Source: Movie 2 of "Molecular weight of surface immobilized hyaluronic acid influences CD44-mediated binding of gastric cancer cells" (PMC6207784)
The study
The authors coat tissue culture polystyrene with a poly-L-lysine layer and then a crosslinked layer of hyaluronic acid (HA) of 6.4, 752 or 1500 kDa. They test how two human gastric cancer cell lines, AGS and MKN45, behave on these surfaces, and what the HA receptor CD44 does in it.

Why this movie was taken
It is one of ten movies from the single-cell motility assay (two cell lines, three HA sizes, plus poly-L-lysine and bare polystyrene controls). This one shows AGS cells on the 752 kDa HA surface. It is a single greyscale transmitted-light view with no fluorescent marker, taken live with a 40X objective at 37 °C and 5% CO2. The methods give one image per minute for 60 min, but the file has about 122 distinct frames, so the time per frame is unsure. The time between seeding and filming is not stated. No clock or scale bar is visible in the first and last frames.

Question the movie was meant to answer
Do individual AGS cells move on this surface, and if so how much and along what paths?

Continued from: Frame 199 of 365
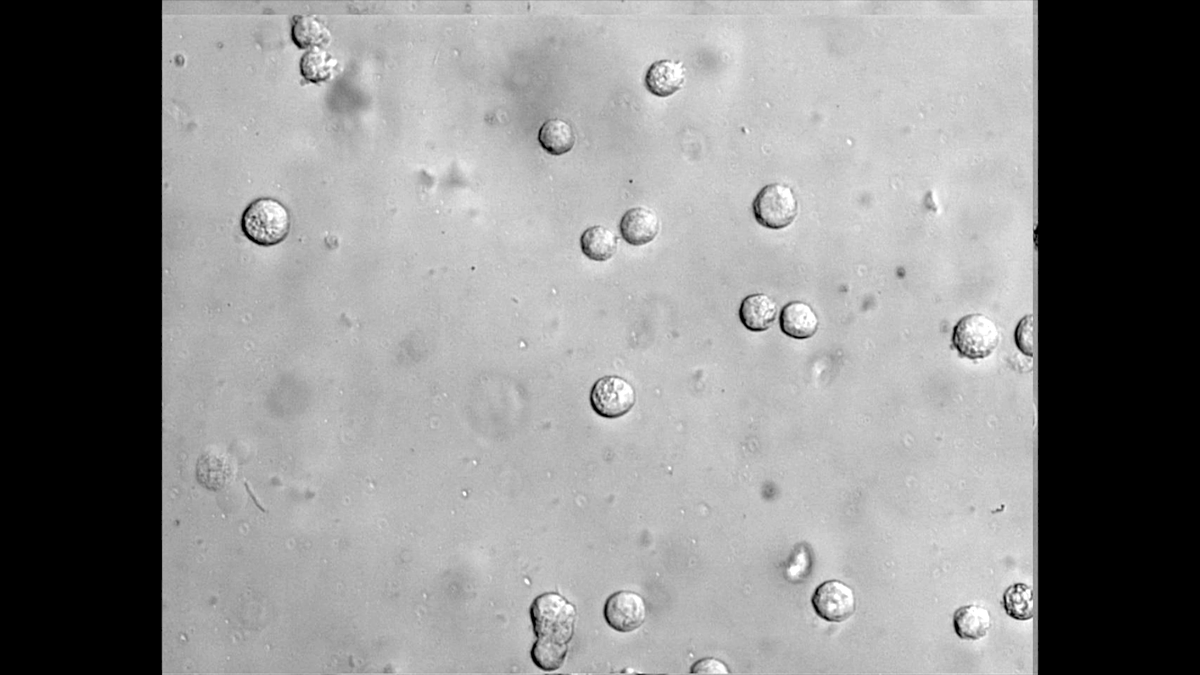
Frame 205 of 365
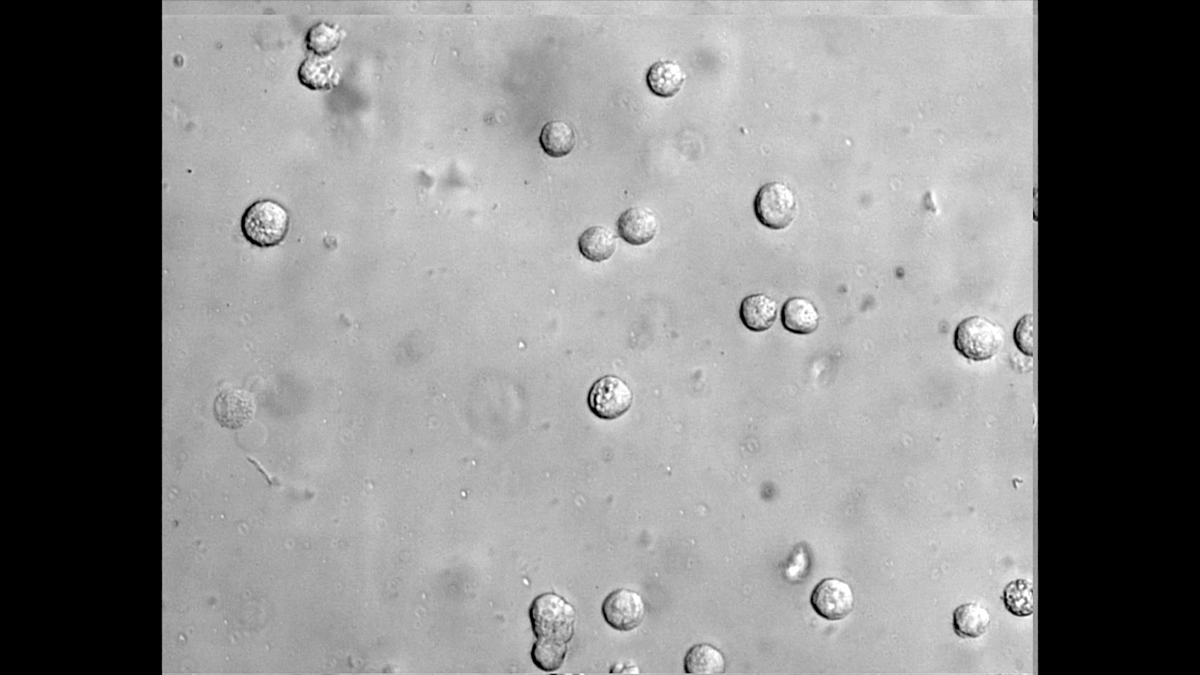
Surface activity is being switched off in two of the blebbing AGS cells, and neither gains any traction from it. The uppermost single cell loses its one-sided fringe and becomes smooth in place. The cell near the side edge withdraws most of its small knobs, keeps a smoother bulge on its opposite side, and shifts only a small fraction of its diameter. Blebs probably retract like this as actin and ERM proteins rebuild the cortex under the membrane, though slight rotation could also hide projections.

Medium flow still carries what is not held. The pale ghost drifts about one and a half diameters toward the upper edge with large, clear blisters on its sides, which fits a dying cell with swollen membrane. A round cell also moves farther into view at the lower edge, without a front. The vacuole-rich arrival barely advances, so it may now be caught too.

The upper pair pivots, still joined and blebbing, and shifts slightly back from the upper edge. The remaining cells stay round and held.

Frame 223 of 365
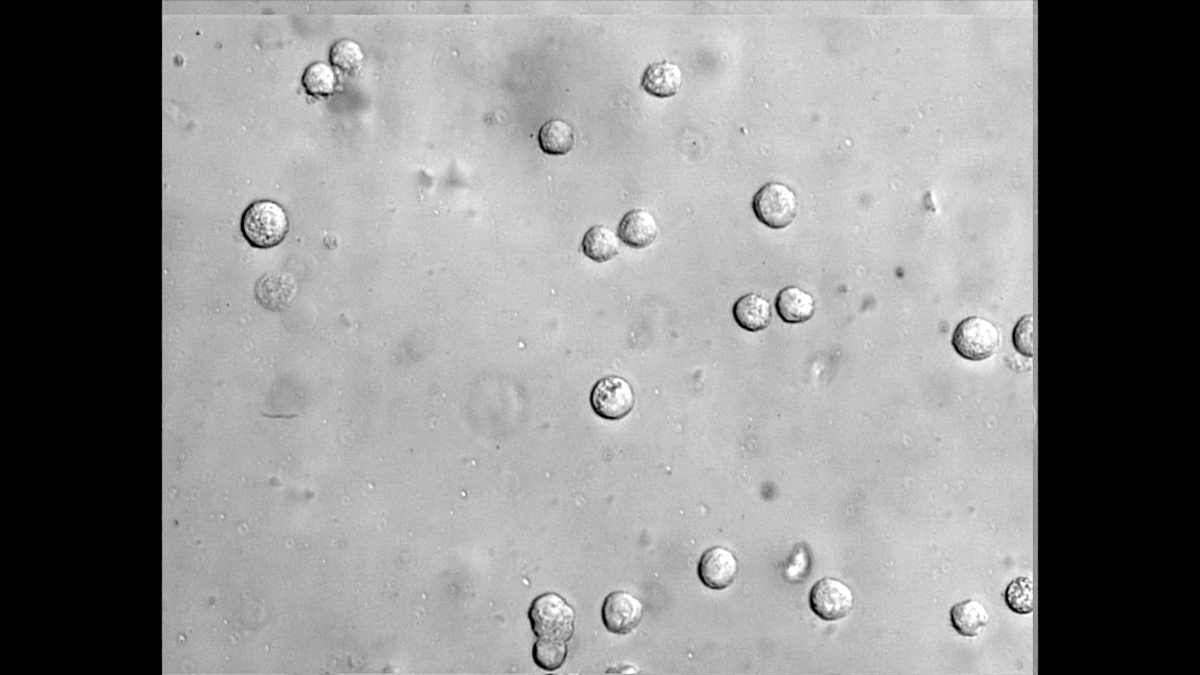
Medium flow is still the main mover, but the newest arrival is losing speed. The round cell that entered from the lower edge travels a little over two diameters in all, with its later steps about half the first. It keeps a smooth rim and forms no leading edge. Slowing could mean its first CD44–HA bonds, though weaker flow is just as possible. The pale ghost drifts about three diameters with its blisters, and a rod-like fragment turns and moves roughly the same way, as passive carriage predicts. The vacuole-rich arrival near the side edge stays put, supporting the idea that it has been caught.

The caught arrival and its partner pivot slightly, their spacing nearly constant, so their bond flexes but holds. The upper pair also swings while losing most of its blebs, becoming two rounder bodies again; this second recovery further favours non-apoptotic blebbing. The cell near the side edge withdraws its bulge, while the uppermost single cell roughens again. Bleb cycles thus run out of step between cells, without producing migration.

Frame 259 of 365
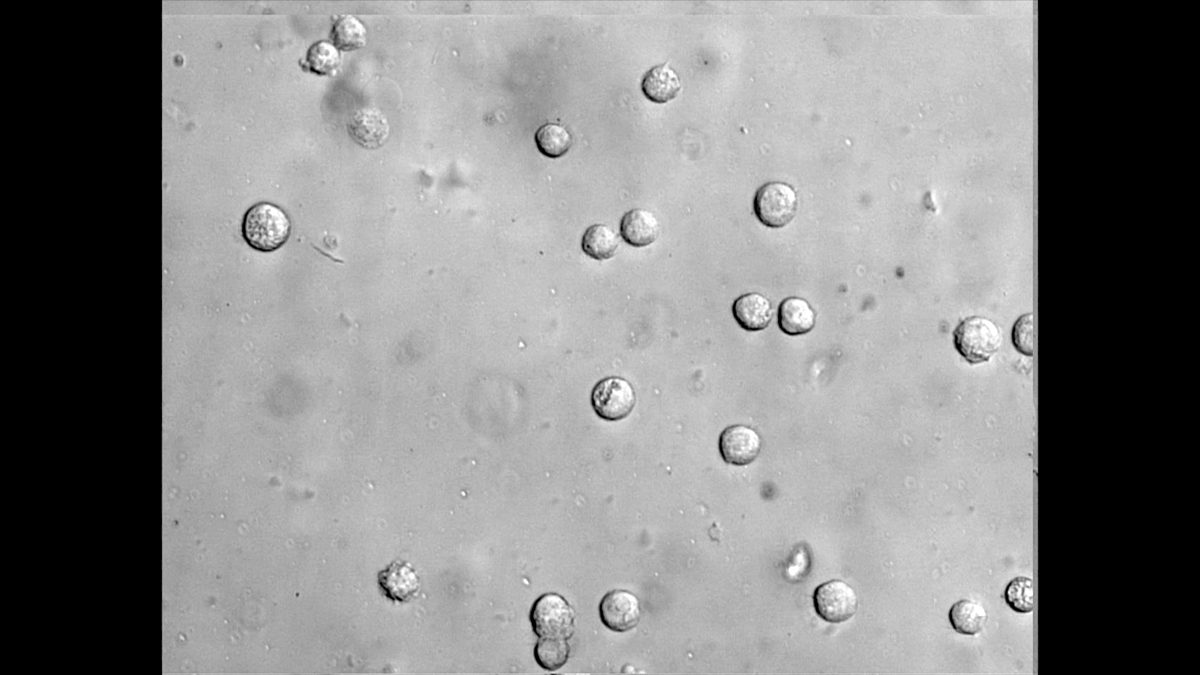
The latest smooth arrival is still not captured, so its earlier slowing was not the start of a lasting hold. It takes one long step, almost stalls, then speeds up again, travelling about three diameters in total without a leading edge. Such stop-and-go motion fits a few short-lived contacts, perhaps CD44–HA bonds, breaking under drag, though uneven medium flow could do the same. The blistered ghost favours some role for flow: it also speeds up late, after gliding past the formerly rough cell, now large, round and smooth, which does not budge. That cell has thus kept its place through both its blebbing and its quiet phase.

A new cell enters from the lower edge, studded with knobs all around, and moves diagonally inward. Projections on every side give it no front, so it is probably carried too.

The caught arrival rocks up and down beside its partner, their spacing nearly constant: a flexible cell–cell bond. The upper pair blebs again while staying joined and shifting about half a diameter. The large round cell near the side edge, recently smooth, again grows blebs along its lower rim in place. No cell has spread.

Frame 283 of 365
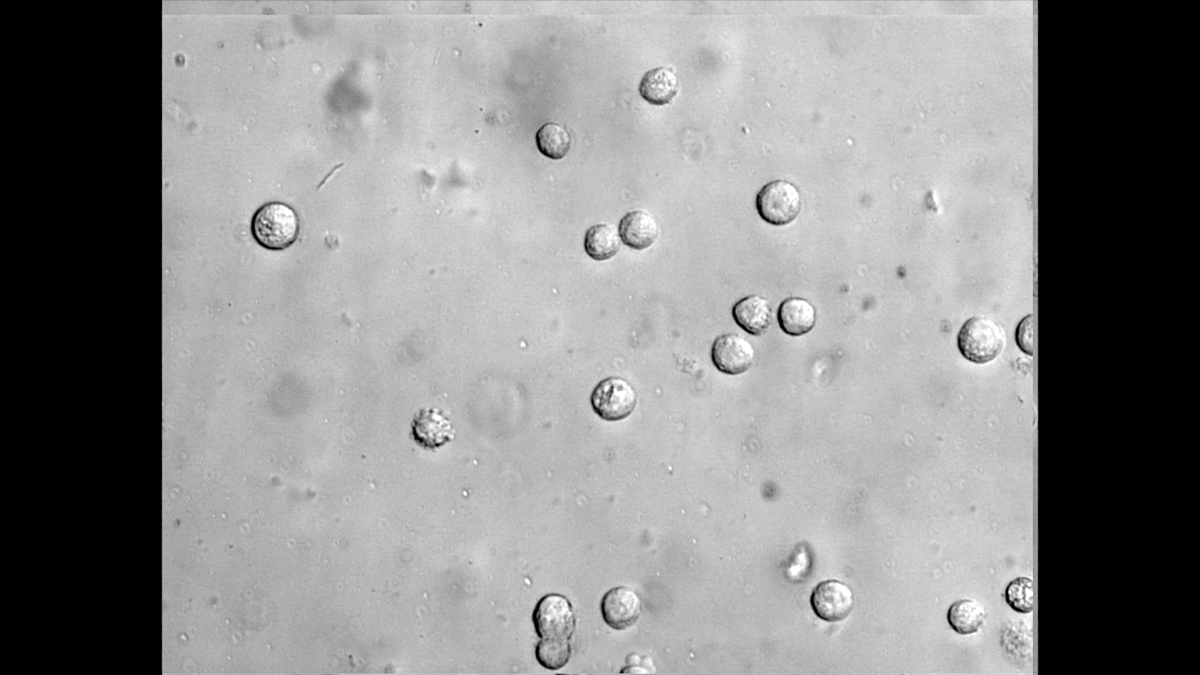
The smooth arrival has drifted up against the caught pair, and cell–cell adhesion may be about to hold a third cell. It travels a little over two diameters in uneven steps, with no leading edge, and ends touching or nearly touching the nearer partner, which now looks slightly angular. That could be contact or cortical deformation, or a rotated view; staying put is the test. A small clump of debris moves the same way and nearly twice as far, so flow explains the heading, while weak CD44–HA bonds or drag near the surface may slow the cell.

The knobbed cell travels almost four diameters with projections still all around, confirming passive carriage. The upper pair and blistered ghost leave past the upper edge, so the pair's bond outlasted any hold on HA. The formerly rough cell, which the ghost passed, now shifts about a fifth of its diameter without spreading, so its tether has some give. The large cell near the side edge smooths its lower rim, another completed bleb cycle. A cell lying across the lower edge since the start pushes up two rounded, clear blebs in place. A granular ghost enters from below.

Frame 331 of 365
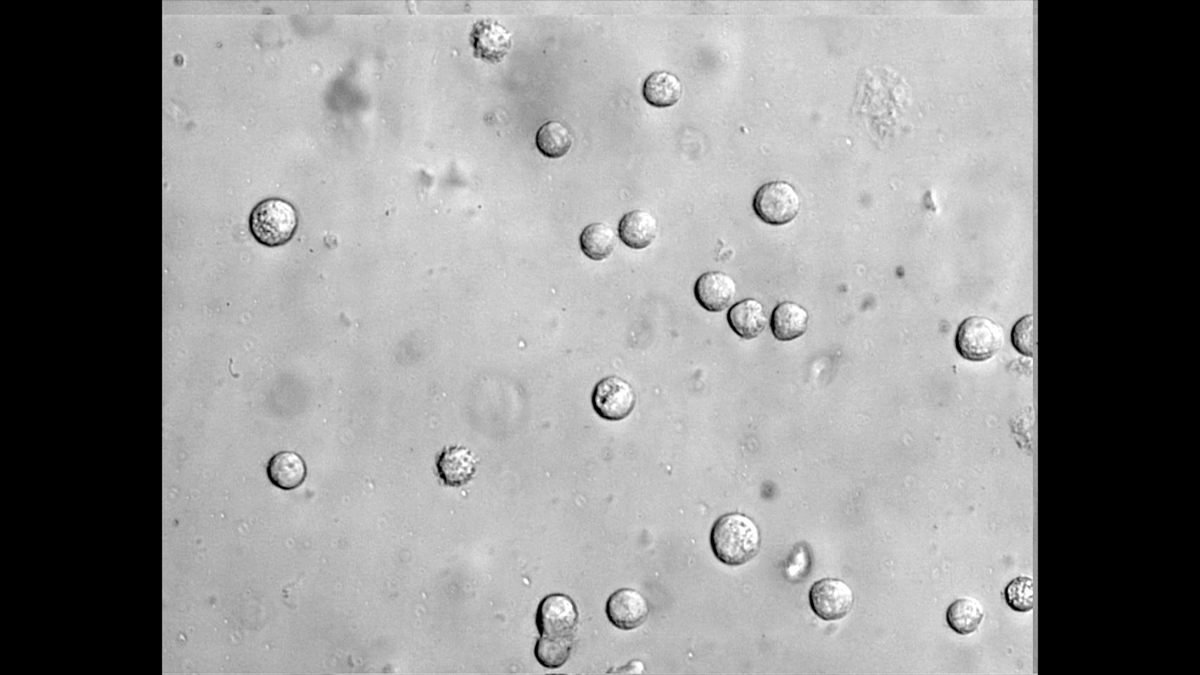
Cell–cell adhesion now holds three cells while the flow carries unanchored ones past. The smooth arrival swings about 100 degrees around the nearer partner in eight minutes, from its lower to its upper side, with their centre spacing almost unchanged. It therefore passes the staying-put test: it is caught by its neighbour but free to pivot on the HA. AGS cells without an added gene express no E-cadherin [PMC9179447], so another adhesion molecule is more likely.

The medium's speed varies. A granular ghost and the knobbed cell both slow to a shared minimum, then speed up together. The arrival's swing comes in several separate steps, some close to that lull, so its pivoting does not simply follow the flow. The shared slowing still weakens my suggestion that brief CD44–HA bonds alone caused the earlier stop-and-go motion.

From the lower edge come a second knobbed cell, a smooth one and a large one. In the last step knobbed and smooth cells travel about equally far, so the projections give no visible extra grip. The ghost goes more than twice as far, perhaps because it rides higher above the surface. Longer-resident cells barely shift throughout, so their tethers hold, yet none has spread or polarised.

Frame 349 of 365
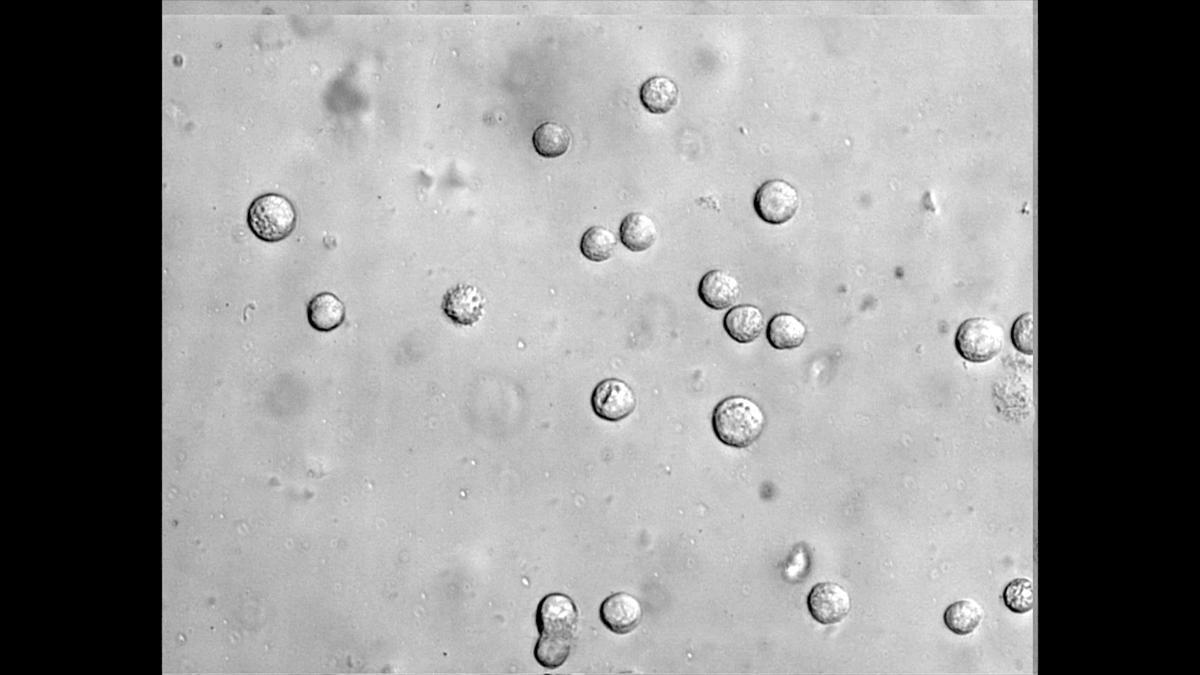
Medium flow still carries every unanchored AGS cell toward the upper edge, and now does so fairly evenly rather than in pulses. A smooth cell and a knobbed cell each travel about four diameters in near-equal steps, and neither forms a front. This again shows that the knobs add no visible grip. The large cell covers about three-quarters of that distance; the granules under its surface change position, which fits rolling, and near-surface drag or brief CD44–HA contacts could slow it. The first knobbed cell and the upper ghost leave the field. A second ghost moves briefly, then nearly stalls beside cells at the side edge, so not all ghosts outrun cells as I suggested.

The caught trio flexes but stays joined while unattached cells sweep past, and its angular middle cell is round again, favouring reversible deformation or rotation. In the resident cell between the streams, a dark inclusion turns into a slanted streak, probably as the cell rocks on its tether. Other residents shift only slightly, and none has spread or polarised.

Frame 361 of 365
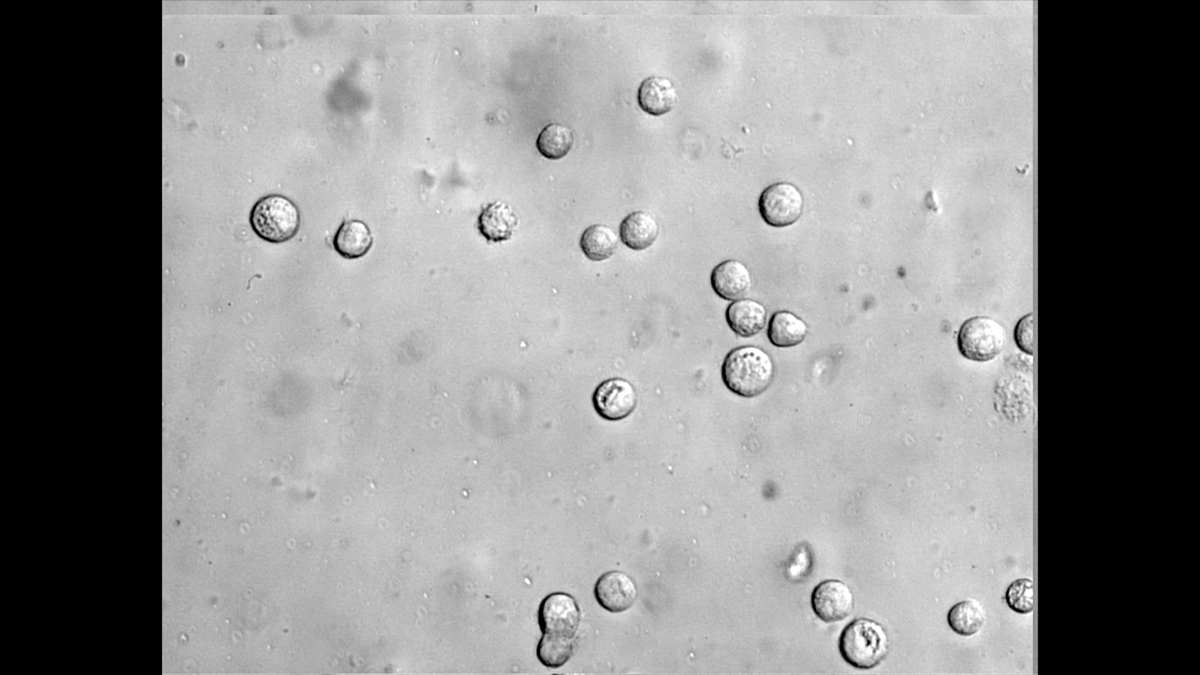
Flow and adhesion now separate cell by cell. The smooth and knobbed cells each travel a little over two diameters toward the upper edge, but unequally in time: in the first minute both slow along with the large cell, the smooth one most, to less than half its previous step, before it surges back. The shared slowing points to a lull in the flow. The smooth cell's extra slowing could be a brief CD44–HA contact, though local currents remain possible. It now carries a short one-sided fringe but forms no front.

The large cell advances about one diameter and keeps slowing as the other two speed up, ending just below the trio. The trio may be obstructing it, or starting to catch it by cell–cell adhesion, but a narrow gap still seems to remain. The trio stays together while its middle and outer cells become flattened or angular, again suggesting flexible cortices, or rotation.

A round cell beside the lower lobed pair slips half a diameter, and a large cell with dark inclusions enters from below. Most other residents hold their places. Near the movie's end, no cell has spread or visibly crawled; the long paths here are best explained by passive transport.

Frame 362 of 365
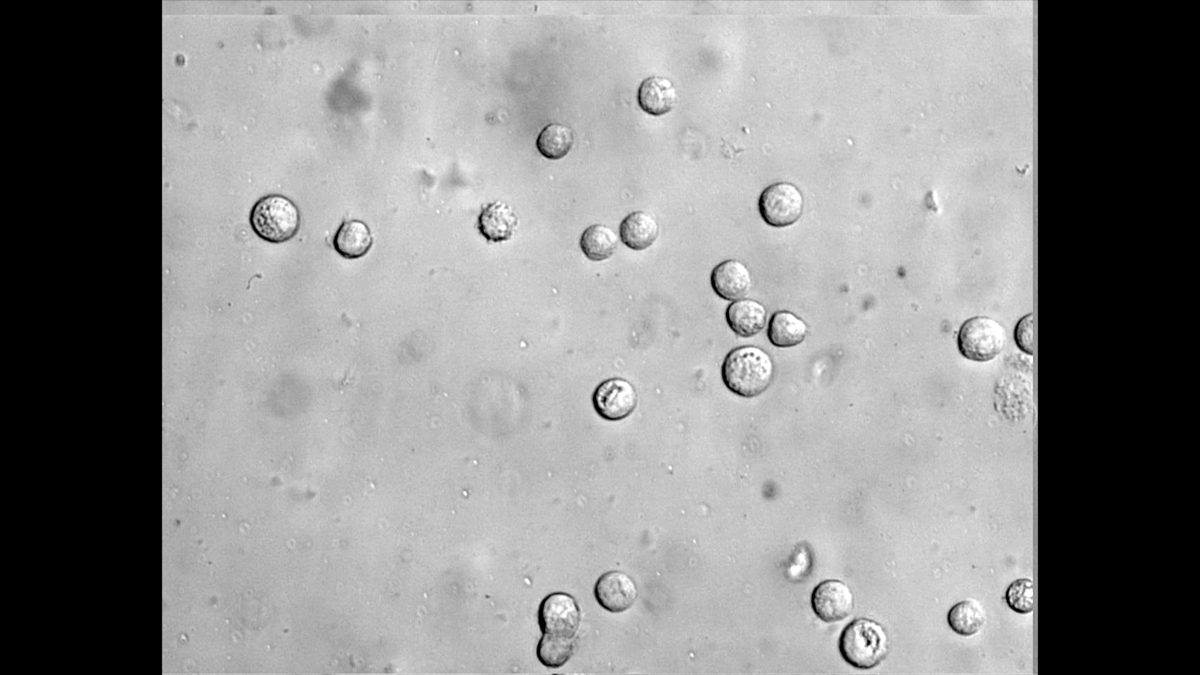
The AGS cells did not visibly change over this interval. The smooth, fringed cell, the knobbed cell and the large cell below the trio all hold the same positions and surface detail. The file repeats each one-minute image about six times, so this is the same moment shown again. The stillness therefore cannot count as new capture by CD44–HA bonds or by cell–cell adhesion, nor as a lull in the flow. Whether the trio has caught the large cell stays open, and the cells remain round, without leading edges.

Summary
AGS cells on 752 kDa HA appear to be sorted by grip: surface tethers hold some, neighbours hold others, and medium flow carries the rest. The file holds 61 distinct images, each shown about six times, which matches one per minute for 60 min. Cells start round and sparse, and more settle by frame 8 (1 min) and between frames 73 and 103 (12–17 min). Residents such as the vacuolated cell then stay within about half a diameter, while loose arrivals and ghosts drift many diameters, mostly toward the upper edge. Blebs form and retract without traction, most clearly in the rough cell, which is smooth by frame 199 (33 min). One arrival stops alone on the HA by frame 115 (19 min); another stops beside it by frame 151 (25 min) and pivots around it; a third joins by frames 283–331 (47–55 min). Through frame 362 no cell spreads or polarises. Roundness is not peculiar to HA: in the companion movies AGS cells on poly-L-lysine and bare plastic also stay round for the hour, so poor integrin grip on HA need not be invoked. CD44–HA bonds are a candidate for the tether; nothing here tests them.

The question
The movie answers this partly. Individual cells change position, but I saw no convincing active migration. Residents mainly jitter, rock or slip: the uppermost single cell and the cell beside the lower pair shift about half a diameter by frame 362, without fronts or tails. Long paths belong to arrivals, the blebbing upper pair and ghosts. They are roughly parallel and uneven, and shared with debris (frames 103–151 and 259–361), so they are best explained by flow. Tracking every cell would therefore overstate motility. Compared with the other AGS movies, cells here are well held: about nine in ten move less than a quarter diameter per minute, as on 6.4 kDa HA, against about six in ten on 1.5 MDa HA and about half on poly-L-lysine and bare plastic. That is one movie per surface, with unequal crowding and unknown flow. Very slow crawling and behaviour after longer attachment cannot be judged.

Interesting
Neighbours catch drifting cells. The trio pivots yet stays joined (frames 151–362), one member swinging about 100 degrees at constant spacing, so cell–cell bonds may outcompete HA contact and seed clusters. I am fairly confident of capture, but not of its molecule: mock-transfected AGS cells do not express E-cadherin [PMC9179447], which leaves other cadherins, other adhesion molecules or shared HA. Calcium removal, hyaluronidase or N-cadherin blockade under controlled flow would separate these.

Blebbing is reversible and unsynchronised. The rough cell and upper pair repeatedly recover rounder outlines, suggesting non-apoptotic cortical cycles in poorly attached cells. Blebs elsewhere expand in 10–30 s and retract over 1–2 min [PMC4632591], so one image per minute cannot time single blebs or follow a knob between images. Confidence is moderate, because rotation and stress remain possible. Fast imaging of LifeAct with a membrane dye, annexin V, and myosin inhibition would help.

Tethering occurs without spreading and differs between cells. Residents hold while similar round cells wash past, and some arrivals stop early. Variable CD44 level, pericellular coat or contact time could explain this; the difference is clear, the cause speculative. CD44 surface labelling before seeding with a non-blocking antibody, stepped shear, and CD44 blockade or hyaluronidase would test it.

